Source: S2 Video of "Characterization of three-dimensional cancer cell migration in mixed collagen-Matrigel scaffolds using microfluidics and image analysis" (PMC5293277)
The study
The authors embed H1299 human lung cancer cells in hydrogels inside a microfluidic device, film them, and track them automatically to see how gel composition, serum and integrin-blocking antibodies affect migration.

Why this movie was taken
It is a representative tracking example for one condition. The gel is type CM (2 mg/mL collagen I plus 2 mg/mL Matrigel). Cells were pre-incubated for two hours with anti-β3 integrin antibody (10 µg/mL), and the side channels were filled with medium containing 20% FBS. Single panel: phase contrast (grey) overlaid with GFP fluorescence (green), stably expressed by the cells; coloured lines are the calculated tracks. The squares are posts, 100 µm per side, that confine the gel to the central chamber; medium channels lie along its two sides. 5× objective, 2D images. The methods give one image every 15 min for 12 h; no clock is printed, and the file's frame count does not match this exactly.

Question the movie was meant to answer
How do cells treated with anti-β3 antibody behave and move in this mixed gel over time?

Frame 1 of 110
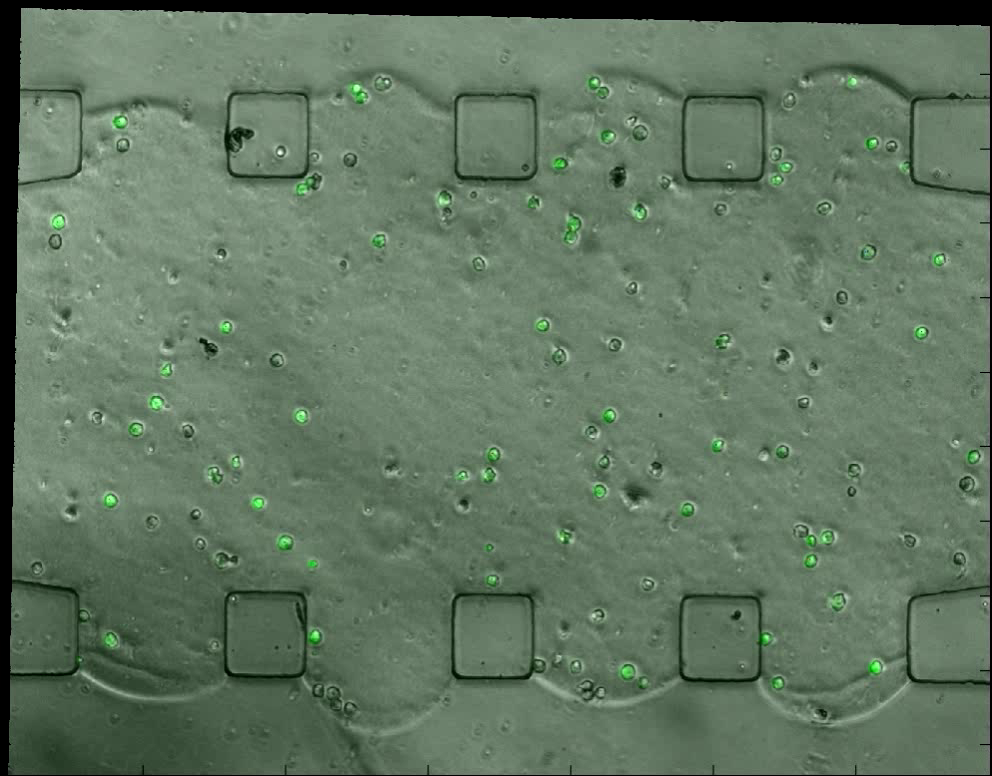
H1299 lung cancer cells sit singly in a three-dimensional mesh of collagen I and Matrigel, held between the posts, and the gel bulges between the posts to meet the serum-rich medium on both sides. To migrate here, a cell normally extends an actin-driven protrusion, grips matrix fibres through integrins, contracts with myosin and releases its rear, squeezing through pores or digesting them wider. In other work, β1 integrins are the main receptors for collagen and laminin, whereas αvβ3 binds RGD ligands such as vitronectin and fibronectin, which serum can supply; H1299 cells recovered from this kind of mixed gel carry more surface β1 than β3 [PMC6964905]. The anti-β3 antibody therefore tests whether cells can still polarise and move with the lesser adhesion route impaired while 20% serum stimulates them.

At the start, the cells have barely engaged the matrix: most are round, about 15-20 µm across against the 100 µm posts, with no long protrusions, and only a few look angular. Recent embedding probably explains this, though the antibody could contribute; one frame cannot separate them. Many cells carry bright GFP, showing expression and retained cytoplasm, while others are dim or unlabelled, perhaps through low expression, poor focus or death. Most are isolated, but some already touch, including two GFP-positive bodies stacked between the inner right upper posts, and a dim cell above a lower post that carries a stalked knob. No tracks exist yet, so motility is still unknown.

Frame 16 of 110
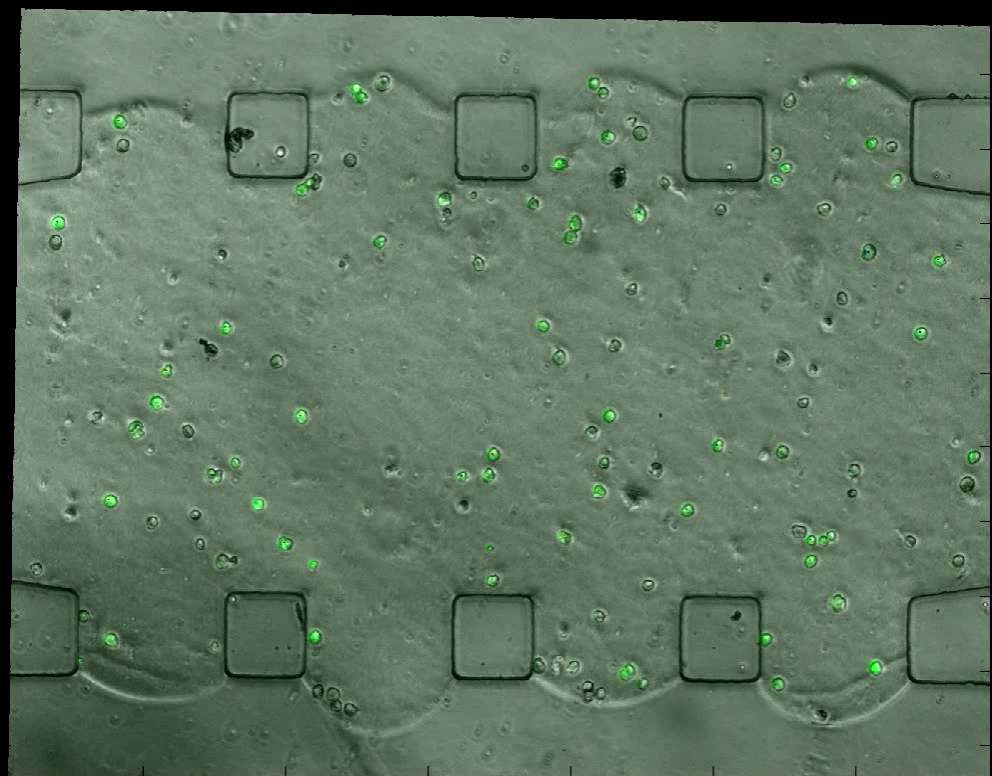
The cells are still mostly parked in the gel. Nearly all stay within a fraction of a cell diameter of where they began, and the few tracks that have started are only specks. The gel edge holds its shape too, so there is no sign of bulk contraction or drift that would mimic migration. Most cells probably have not yet built stable protrusions, or the pores are too tight without traction or matrix digestion. Slow recovery from embedding and β3 blockade both remain possible.

A GFP-positive cell pressed against the upper right end post leaves it between frames 8 and 14 and moves about 20 µm into the gel, so the antibody has not stopped all movement. A dim cell near the neighbouring post has a thin process-like streak beside it that sharpens, perhaps a protrusion or a second cell out of focus.

Three round GFP-positive cells change shape abruptly in place. The one near the lower gel edge, in the bay left of the inner right post, becomes lumpy by frame 7 and then two-lobed; one in the left of the gel turns lumpy at frame 15; and one in the cluster above the right lower post becomes two touching bodies by frame 16. Cytokinesis with cortical blebbing fits this best, so these cells probably still cycle in serum, though lobing or overlap in depth is possible.

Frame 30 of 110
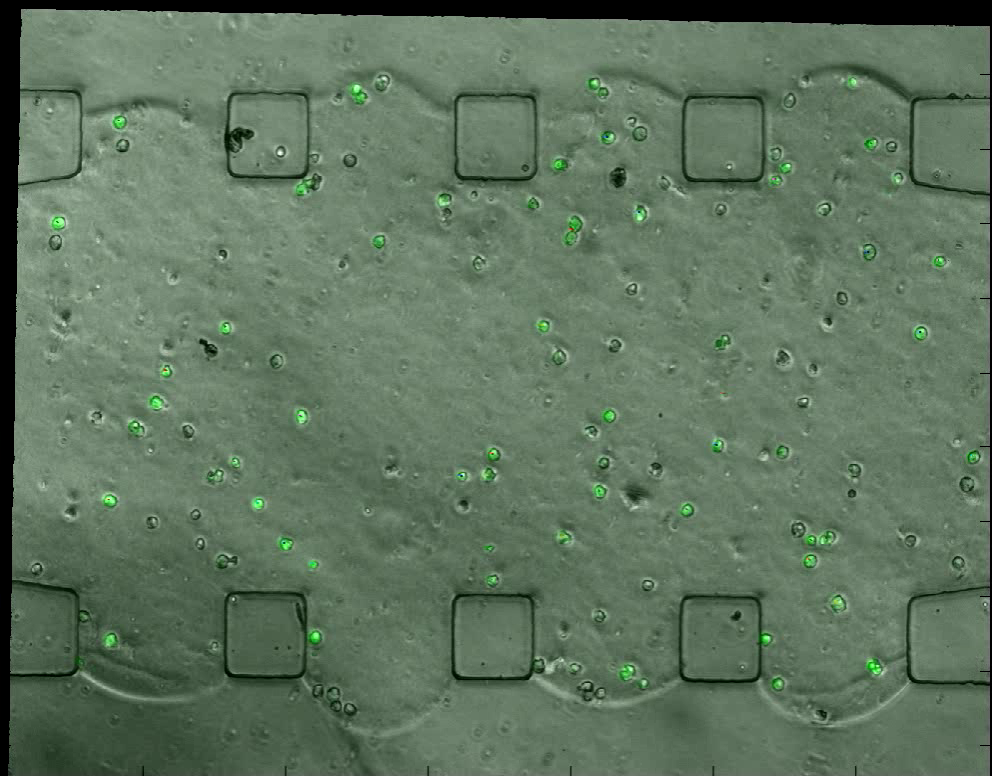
Most cells still hold their places in the gel. The short tracks stay within about a cell's width, so they jiggle or change shape without net travel. The gel edges remain fixed too, so this stillness belongs to the cells. Such persistence makes a brief post-embedding lag somewhat less convincing, but slow spreading, tight pores and β3 blockade cannot be separated within this movie.

The cells that lobed earlier stay that way: the pair in the cluster and the one near the lower gel edge keep two bodies, and the lumpy cell in the left of the gel settles into two smooth lobes by about frame 24, as daughters would after blebbing subsides. Near the lower gel edge, beside the right end post, another round GFP-positive cell becomes two-lobed at about frame 26. Together these favour proliferation without dispersal.

The cell that left the upper right end post rounds up and stops, but puts out a faint extension into the gel, probably a new leading protrusion that is not yet pulling the body. The streak beside the upper-post cell persists and starts to break up. The stalked knob on the dim cell above a lower post is unchanged since the start, so it may be an attached neighbour or debris, not an active protrusion.

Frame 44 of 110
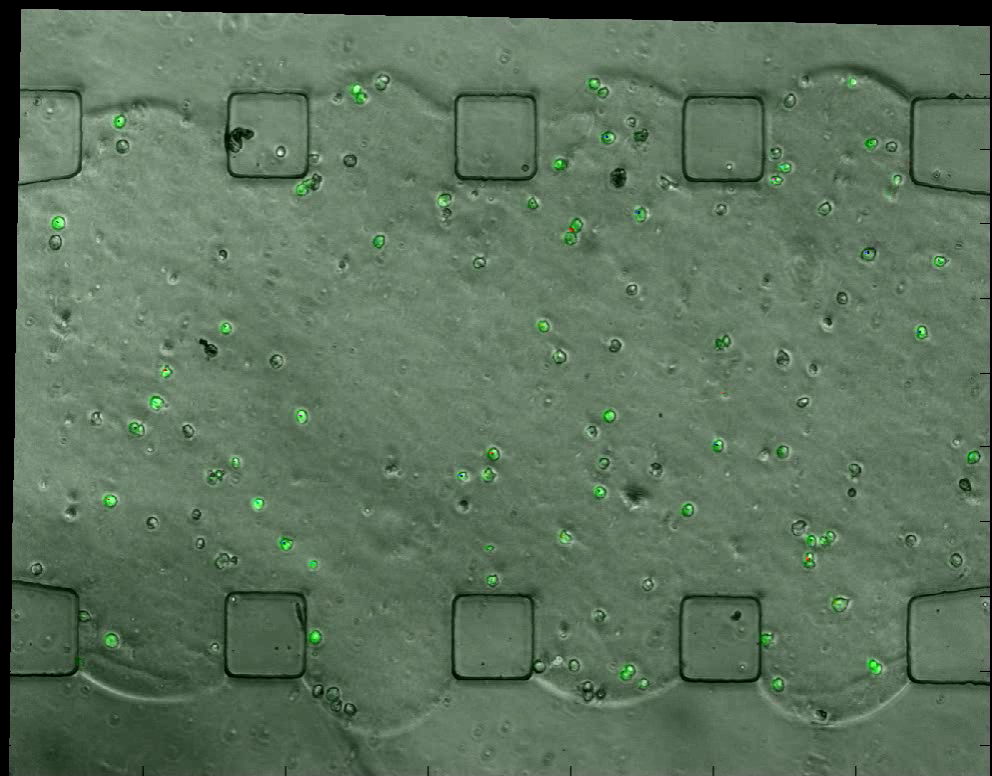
The cell that left the upper right end post now builds a long protrusion. Its body stays within about 5 µm while the extension pointing into the gel lengthens to 20-30 µm and fills with cytoplasmic GFP by frame 44. It has polarised despite anti-β3 and is probably testing grip ahead, perhaps through β1 integrins, before committing its rear.

A GFP-positive cell just below the small cluster above the right lower post probably divides. It is round at first, stretches toward the lower gel edge by frame 34, and becomes two stacked bodies that stay in contact. Cytokinesis fits this order best, though a deep lobe or overlap remains possible. The short new track here would then mostly record the cell's centre shifting as it splits, not migration.

Elsewhere, the cells remain almost stationary. The dim neighbour of the dividing cell becomes elongated and angular, a sign that actin and myosin still deform it without carrying it forward. Near the upper gel edge, a smooth round unlabelled cell becomes blebbed at frame 31, then dark and shrunken with small fragments beside it by frames 37-44, which favours death over a focus change. The contribution of β3 blockade is still unresolved.

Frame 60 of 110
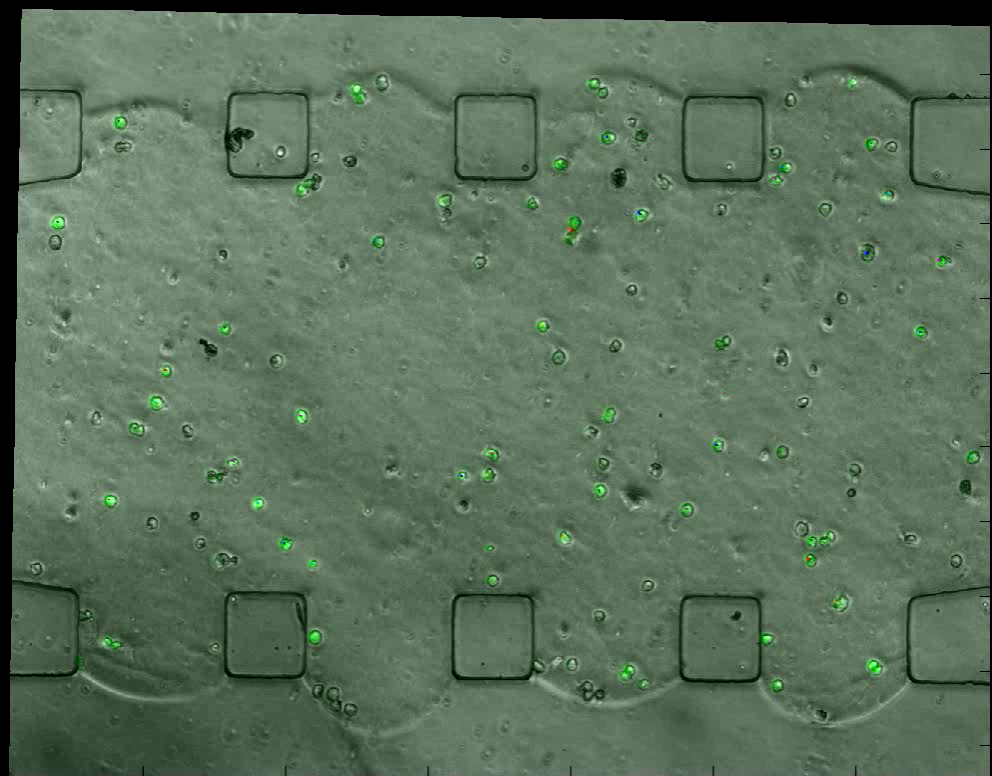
Most cells remain trapped in place, but one now completes what looks like a real migration step. Near the upper right end post, the GFP-positive cell with the long extension thins into a dumbbell, and between frames 48 and 50 its body moves into the extended end; by frame 60 it is compact again, about 20 µm further inward. Protrusion followed by rapid body advance suggests that the front gripped, perhaps through β1 integrins, and the rear then let go. So β3 treatment has not abolished movement, although how much it slows the others is unknown.

Several confined cells split into lobes at almost the same time. Near the lower left end post, a round GFP-positive cell becomes two touching lobes at frame 48 and then stretches without travelling. A GFP-positive cell in the middle of the gel becomes two-lobed by frame 50, and a round unlabelled cell near the upper left end post blebs at frame 50 and is two smooth bodies by frame 52. Division fits all three, though lobing or overlap is possible. A small unlabelled cell above the next lower post turns darker and more compact, possibly dying.

The pair I read as probable daughters below the cluster now looks like one compact body, so that division is less certain; overlap in depth or a transient lobe could explain it.

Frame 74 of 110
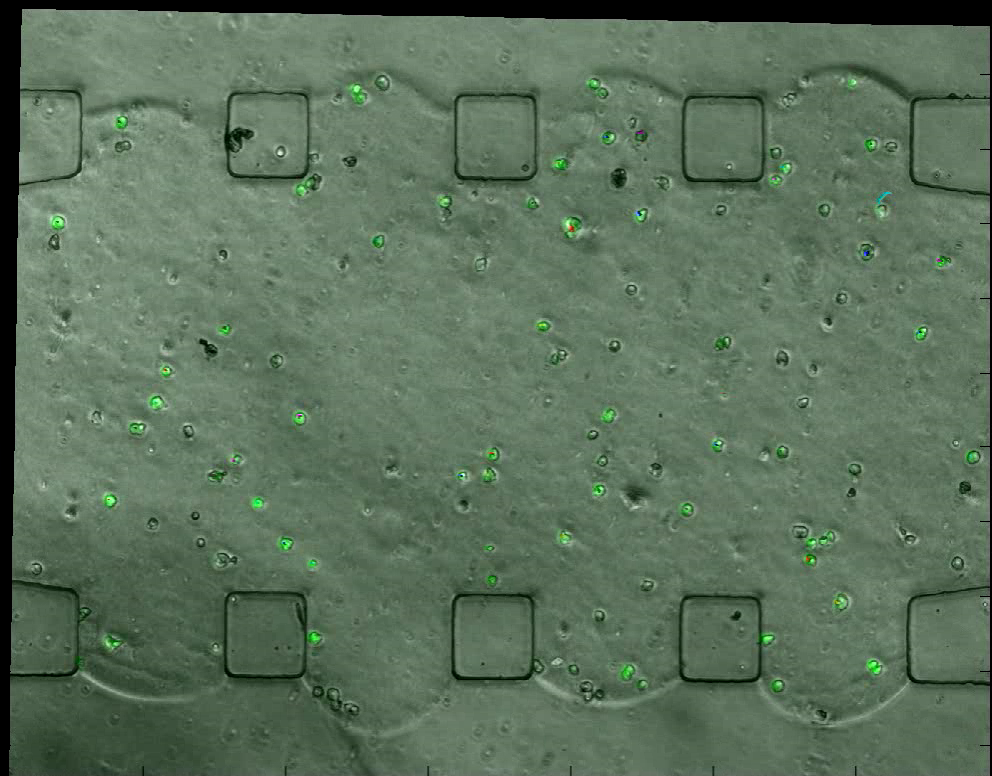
Most cells remain confined, but the GFP-positive cell near the upper right end post takes another step. It elongates, travels roughly 20 µm deeper into the gel by about frame 72, then rounds up, leaving a short curved track, while its neighbours and the gel edge stay put. A second advance suggests it can renew protrusion, grip and rear release despite anti-β3 treatment, perhaps through β1 integrins. It may also have found a looser path, and incomplete β3 blockade cannot be excluded.

Below the upper gel edge, between the two inner right posts, the GFP-positive pair present since the start changes unequally: the lower body shrinks or drops out of view, while the upper one swells at frame 72 into a broad, round body. Mitotic rounding of the upper cell could do this, as could overlap of the two. Near the centre, a round, weakly labelled cell becomes two touching bodies at frame 67, a possible division.

Near the upper right gel edge, an unlabelled cell elongates by frame 70 and breaks into several small bodies by frame 72, which fits blebbing death better than division. The lobed cell by the lower left end post gathers into one angular body, so either its lobes belong to one cell changing shape reversibly or two daughters are overlapping.

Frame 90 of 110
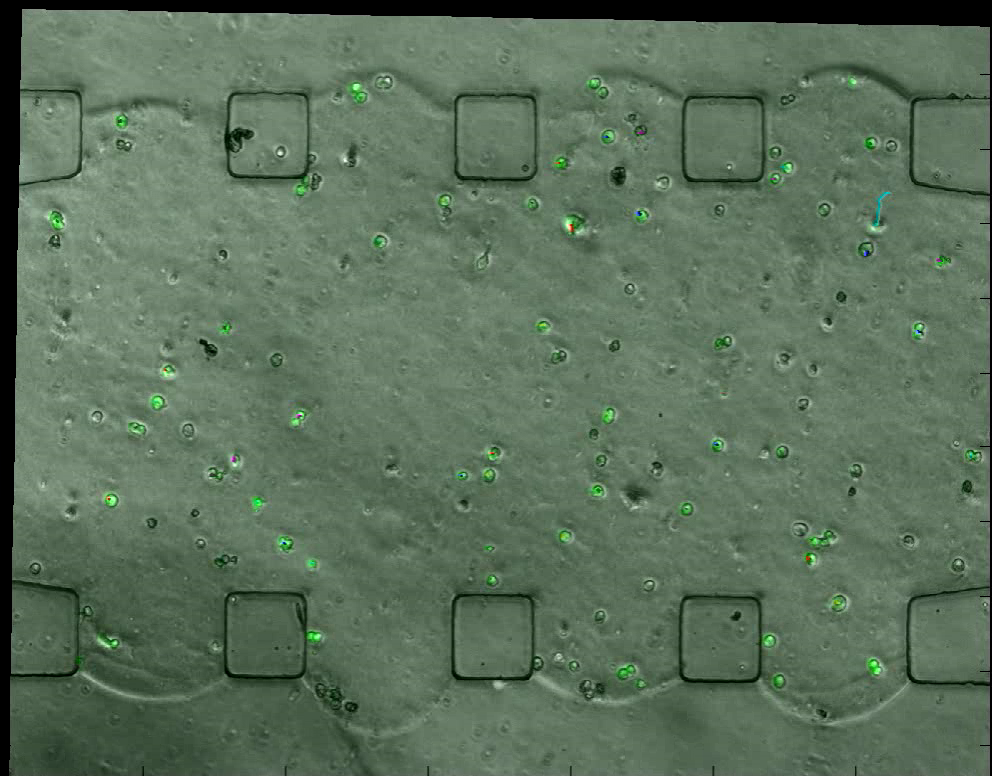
The migrating cell near the upper right end post keeps going while most others stay confined. It advances another 25 µm or so, almost all before frame 85, and its track straightens toward the gel interior. Repeated steps in much the same direction suggest sustained polarity, perhaps through β1 grip or along a looser path; a gradient cannot be inferred from one cell.

Other cells change shape without travelling. Left of centre, a round GFP-positive cell becomes two touching lobes at frame 84 and stays so, and another at the right margin of the field splits into two bodies in the same image; both fit cytokinesis. The cell by the lower left end post stretches again, and an unlabelled cell below the upper posts grows a process and becomes a spindle. Both probably generate protrusive force without enough net traction to move.

Unlabelled cells are failing meanwhile. The stalked cell above a lower post shrinks by frame 79 into small, dark, beaded bodies, while its knob stays as before, and several other round unlabelled cells turn dark and compact around frames 86-90. Death is likely for these, and it could make part of the population immobile for reasons other than adhesion.

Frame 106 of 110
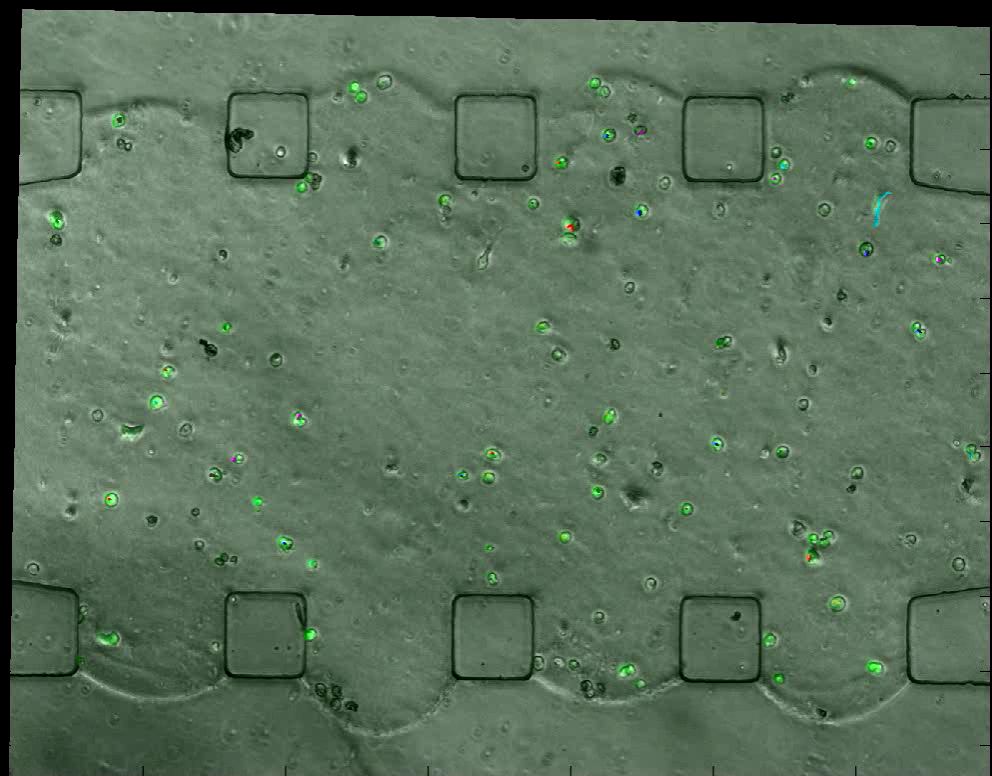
The one clear migrator now reverses. After staying at its deepest point until frame 93, the GFP-positive cell near the upper right end post shifts about 15 µm back within one image and is roughly 30 µm back by frame 106, so its track doubles over itself. Its direction is less stable than I suggested. Switching front and rear within an already opened path would explain this; the sudden first shift also fits elastic recoil or retraction of a stretched body.

Several confined cells spread more. In the left of the gel, the two-lobed GFP-positive cell becomes a single concave body with pointed ends from about frame 98. The unlabelled spindle below the upper posts lengthens its process by frame 94, and a round cell further right elongates. These fit traction against anchored tips, without net travel.

Between the inner right upper posts, two stacked bodies are visible again. Two were there from the start, so the partner coming back into view or spreading explains this without a new division. The two-lobed cell beside the lower right end post loses its seam but keeps an elongated outline, so two tightly apposed daughters and one reshaped cell both remain possible.

From about frame 92, the lower gel edge turns granular and grains collect in the gel bays behind it, while the upper edge stays smooth. Debris from dying cells, precipitate, gel erosion or microbial growth could cause this; nothing here identifies it.

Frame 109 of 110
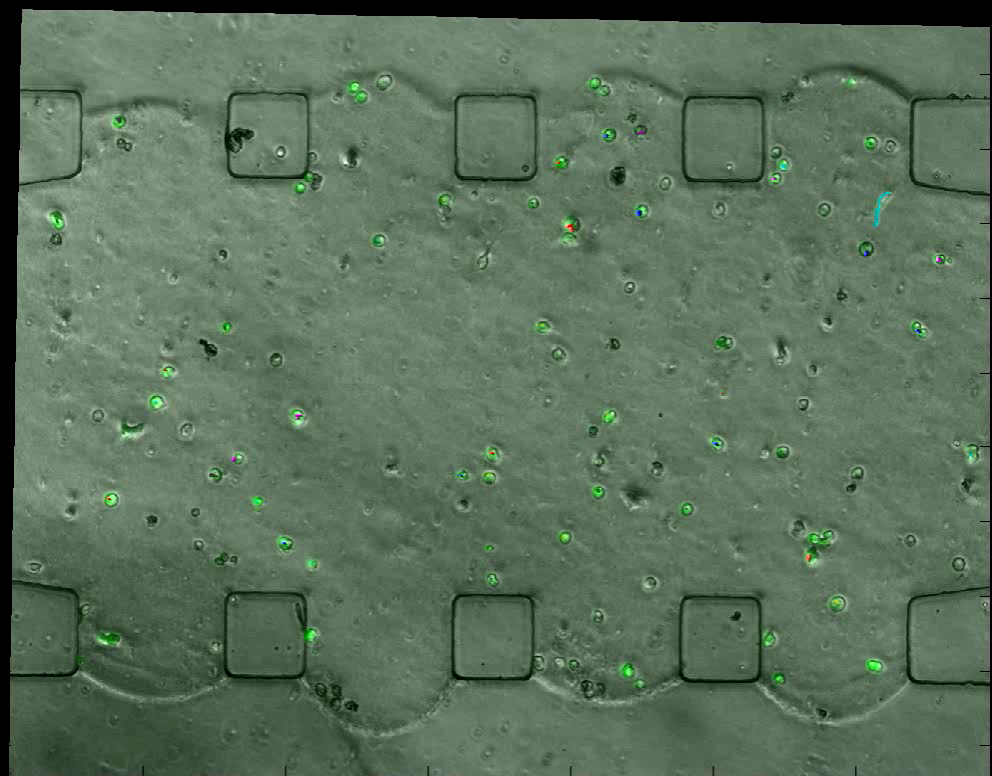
The system ends much as it has been: most cells stay confined but keep reshaping in place. The small changes come together between frames 107 and 108, so this interval probably holds only one new image. Near the lower gel edge, left of the inner right post, the long-lived two-lobed GFP-positive pair now looks like one compact body; rotation of two daughters into overlap would explain this as well as contraction or fusion. The cell by the lower left end post remains elongated without travelling. The unlabelled spindle below the upper posts narrows slightly while its body stays put. Cortical contraction and renewed or lost grip would explain these shifts, though slight refocusing could contribute.

The migrator drifts a little further back and lies near the outer end of its folded track, about 50 µm from where it started, so its net displacement is well below its path length. Over the movie, anti-β3 treatment leaves protrusion and occasional migration possible, probably through β1 integrins. In the companion recording of the same gel and serum, with no antibody listed, many cells are elongated and several travel far, so this population is unusually still. Whether β3 blockade causes that, rather than poor viability or too little time in the gel, needs a matched control.

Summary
H1299 cells in this collagen-Matrigel mesh can move only if protrusion, integrin grip, myosin contraction and rear release work together while pores admit or are opened for the cell. Here the parts rarely combined. If the file spans 12 h evenly, 9 frames are about an hour.

Of 50 GFP-positive bodies that could be followed to frame 107, the median net shift was 2-3 µm and only one exceeded 20 µm. That cell left the upper right end post by frame 14 (about 20 µm), grew a protrusion through frames 20-48, moved its body into it at frames 48-50, and stepped on to its deepest point, nearly 90 µm from its start, around frames 85-93 (9-10 h). It then moved back, jumping about 15 µm at frames 93-94, and ended about 50 µm from its start.

Meanwhile, confined cells reshaped. From frame 7 onward, round GFP-positive cells repeatedly became two-lobed, often after a brief lumpy phase, consistent with division; some stayed paired for hours and others later looked single. An unlabelled cell formed a spindle by frame 90, and a left-side cell spread from frame 98, without clear travel. Several unlabelled cells darkened, shrank or fragmented, suggesting death. The gel did not shift, so the migrator's path was not bulk drift, but the lower gel edge turned granular from about frame 92.

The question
Cells treated with anti-β3 mostly remain rounded and confined over the movie, with reshaping throughout and rare migration. Frames 1, 30, 60, 90 and 109 show this persistence. The migrator's steps and its return show that treatment does not abolish polarity or movement. Its drawn track begins only near its frame 50-55 position, so it omits the earlier advance. Residual movement through β1 is plausible, since H1299 cells in this kind of gel carry more β1 than β3 [PMC6964905], but the movie does not test it.

The companion recording of the same gel with 20% serum, with no antibody listed, behaves very differently: measured the same way, 12 of 63 GFP-positive bodies end more than 20 µm from their start, and about a third are elongated near the end, against 7% here. This fits impaired spreading and migration after anti-β3. It is one device each, however, and the companion's cells are already elongated in its first frame, so time in the gel or health may differ. There is no isotype control, and receptor blockade is not measured.

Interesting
1. The migrator retraces its path (frames 93-109). It may reuse a channel it opened, or recoil elastically, which the sudden first jump favours. The reversal is fairly certain, the cause is not. Imaging collagen by reflection with a live actin marker, with and without protease or myosin inhibitors, would separate these.

2. Many GFP-positive cells split into lobes but do not disperse. The cluster pair (frame 16 on), the right-margin pair (frame 84 on) and the lower-edge pair (until frame 107) persist for hours, while the cell below the cluster looks single again by frame 52. Daughters trapped by the matrix and overlapping in depth, failed cytokinesis or reversible lobing could explain this. I am fairly sure of the shape change and moderately sure that most are divisions. Confocal stacks with a histone reporter would decide.

3. At least eight unlabelled or dim cells darken, bead or fragment, including one near the upper gel edge (frames 31-44), one at the upper right gel edge (frame 72) and the stalked cell (frame 79). Death seems likely but unproven, and could make the population look immotile. Caspase and membrane-integrity dyes, compared with untreated gels, would test viability and any antibody contribution.

4. Grains gather at the lower gel edge and in its bays from frame 92, but not at the upper edge. The accumulation is clear and its nature unknown: cell debris, precipitate, gel erosion or microbes. Higher magnification with a DNA stain would tell them apart.

